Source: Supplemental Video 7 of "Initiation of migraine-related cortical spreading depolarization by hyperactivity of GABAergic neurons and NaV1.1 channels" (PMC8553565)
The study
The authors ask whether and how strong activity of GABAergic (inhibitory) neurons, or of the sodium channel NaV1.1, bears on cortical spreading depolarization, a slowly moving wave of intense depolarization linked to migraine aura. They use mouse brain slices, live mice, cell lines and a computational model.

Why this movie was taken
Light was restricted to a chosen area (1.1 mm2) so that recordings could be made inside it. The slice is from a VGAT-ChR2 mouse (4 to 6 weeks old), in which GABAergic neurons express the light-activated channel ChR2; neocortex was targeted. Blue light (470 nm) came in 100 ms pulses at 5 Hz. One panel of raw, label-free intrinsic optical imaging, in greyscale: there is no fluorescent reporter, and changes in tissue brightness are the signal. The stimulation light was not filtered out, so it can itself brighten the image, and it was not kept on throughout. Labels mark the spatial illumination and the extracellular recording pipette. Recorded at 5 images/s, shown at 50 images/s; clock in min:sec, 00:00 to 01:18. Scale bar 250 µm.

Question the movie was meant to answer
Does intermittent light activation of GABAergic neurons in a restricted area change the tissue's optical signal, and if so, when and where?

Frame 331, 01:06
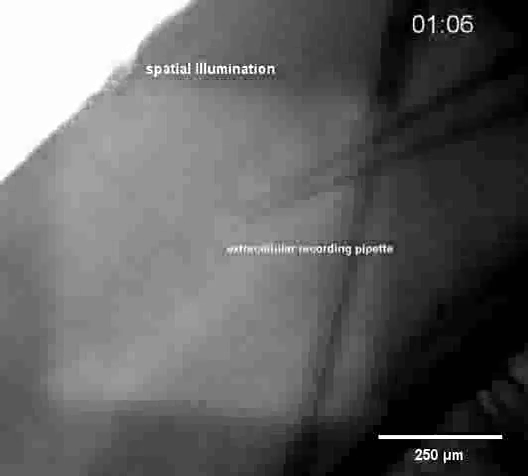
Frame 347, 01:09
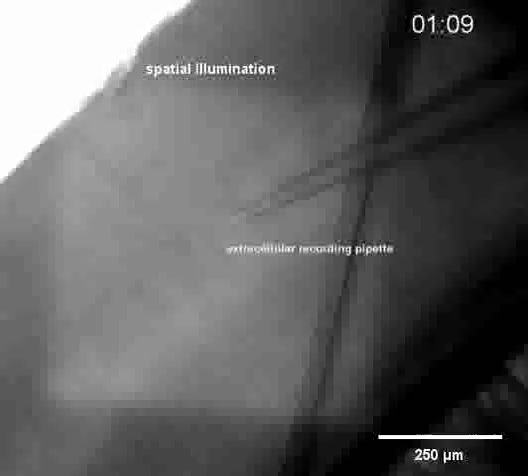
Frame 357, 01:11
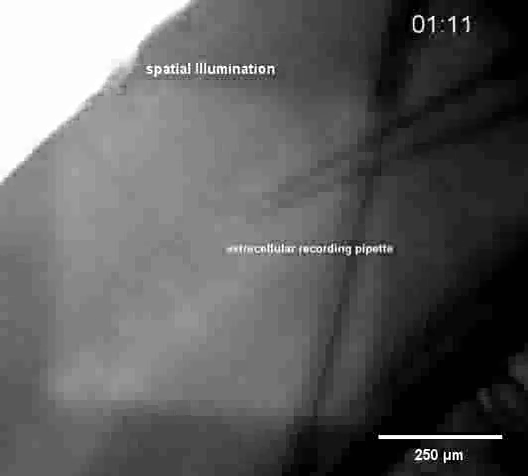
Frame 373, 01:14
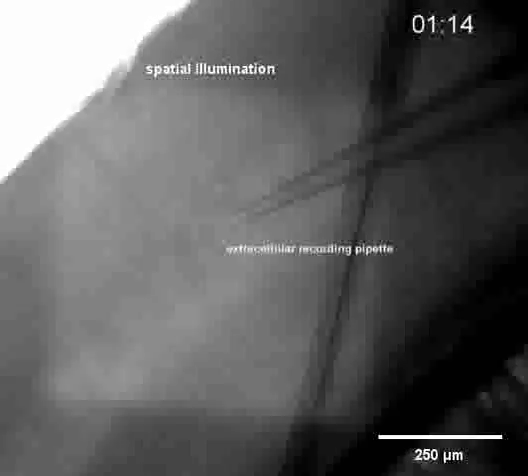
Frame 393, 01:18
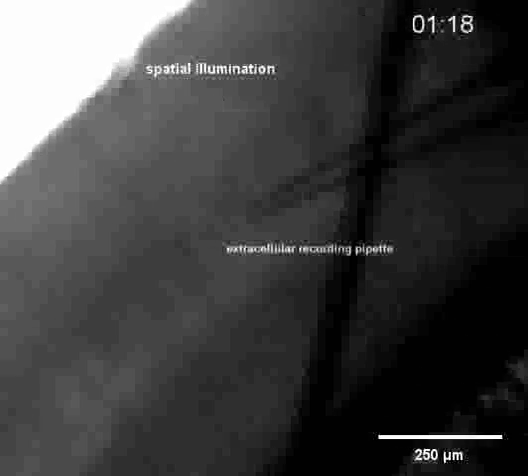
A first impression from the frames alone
The response starts at one focus beside the pipette, although the whole patch is lit. For about 75 s the cortex in dark images shows no abrupt change. Then, per the notes, a curved brightening appears next to the pipette at 01:15–01:18, while the rest of the lit area stays near baseline. Uniform drive of GABAergic neurons would not by itself pick this site. Inference: potassium crosses a local threshold where interneurons are dense, light is strong or clearance is poor, or where the pipette has injured cells. The crescent is only faint in the contact sheets (frame 393), so its detail rests on the notes.

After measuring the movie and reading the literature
Brain wave starts at one spot under light
In this one slice a whole square of mouse cortex was lit to drive inhibitory neurons, yet the depolarization wave began in one small area near the recording pipette and grew as a ring; the paper already treats such waves as starting focally, and what chose the spot is untested.

What cannot be tested comes first: nothing in these files can show why this spot was chosen. That needs many mapped slices with the pipette absent or moved, and there is one slice here.

What is seen is clear. For over a minute the dark-phase image is quiet. A bright crescent then appears on the pial side of the pipette, weakly at frames 377-380 (01:15) and plainly at 386 (01:17). It reaches about 5 grey levels against a baseline SD of 0.24, while a lit control region stays flat. The brightened share of the patch grows from 1% at frame 370 to 11% at 388 and 24% at 404. Light-on frames, compared with one another, agree. The crescent is the strongest part of a ring around a slightly darker core, which widens at about 1.9-2.6 mm/min and leaves the lit square. This is a cortical spreading depolarization; the paper reports a mean of 3.2 mm/min.

Repeats are fewer than 'always one focus'. Of two other lit-patch movies, Video 9 shows a compact start; Video 6 is first seen as a large ring once the light is off. Whole-hemisphere light (Video 5) begins as several spots along a layer. Under the toxin (Video 1) one slice has a compact ring and the other a broad patch.

The source paper says depolarizations initiate focally and that under whole-field light the site was variable and not identifiable in advance. In other slices it measured K+ of about 12 mM at ignition. The threshold idea is thus the paper's own; this movie carries no K+ trace. Nearest outside result opened: ischaemic slices starting in layer 4 barrels (PMC5736969).

On site choice the measurements conflict. The dark core is 63 um from the tip and 7 um from the shaft line, favouring the pipette, but it was picked afterwards. Fitted origins are 165-200 um from the tip, where 19% of patch pixels are as close as 165 um. Video 9 starts touching its tips and Video 5 just below one; in the one judgeable toxin slice the focus is far from the pipette. The origin is 230-240 um from the patch centroid, against a pure centre effect, and away from the camera's brightest light. I first proposed that faster superficial spread shifts the apparent origin toward the pia; fits with free speeds made the pial direction slowest, against that.

Verdict: observation confirmed in one slice; focal start and K+ mechanism belong to the paper; site selection is open.

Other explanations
1. Pipette injury or local effect, about 25%. For: the dark core is 63 um from the tip and 7 um from the shaft line; 3% and 1% of patch pixels are that close. Video 9 starts touching the tips, on their pial side, and Video 5 starts just below a tip. Against: the core was chosen after seeing it; fitted origins are 165-200 um from the tip, where 19% of patch pixels are as close as 165 um; tips are put in the intended initiation area by design; in Video 1 b1 the focus is about 150 px from the visible pipette (1 of 1 judgeable; no pipette could be placed in b2).
2. Brightest light, about 8%. Against: camera on-minus-off signal peaks deep at (250,308), and 55% of the patch is brighter than the origin. Weak: tissue scattering is mixed in.
3. Faster superficial spread faking the pial offset: went AGAINST my first report. Fits with free speeds gave the pial direction the slowest speed (1.2-2.4 against 2.2-3.3 mm/min deep) and kept the origin on the pial side. The pial offset may instead reflect the stronger pial signal crossing threshold earlier.
4. Local interneuron density or poor clearance: untestable, about 30% together with unknown causes.
5. Compression or stimulation-light artefact, under 2%: light-on and light-off frames agree and the ring continues after light off.

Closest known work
Nearest: PMC8553565 (source, opened). Same: focal start of optogenetic CSD and K+ threshold. Left over: the position of ignition inside one patch, one slice, cause untested.
PMC5736969 (passages opened): oxygen-glucose deprivation over whole rat barrel slices still starts in one or more layer 4 barrels. Same: local start under a global drive. Different: ischaemia, rat, layer identified.
PMC8663723 (passages opened): hippocampal SD in bath 0 Mg/5 K starts in CA3.
PMC12136302 (passages opened): same group; CSD by KCl puff; states faster superficial propagation. The direction-dependent fit here does not show that.
PMC10408042 (abstract opening only): KCl puffs on layer 2/3; a focal trigger, so no test of site choice.

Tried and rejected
First arrival map was contaminated by half-lit frames 372 and 385 and redone. Circle fits were unstable. Ray tracking failed toward the pia and worked laterally and deep. Direction-dependent origin fits did not support faster pial spread or an origin at the dark core. The Video 6 scale bar was not reliably measured, so Video 6 geometry is by eye. The slow rise and fall of lit brightness (about 120 to 180 to 138) is more likely a beat between 5 Hz light and 5 images/s than tissue signal (inference).

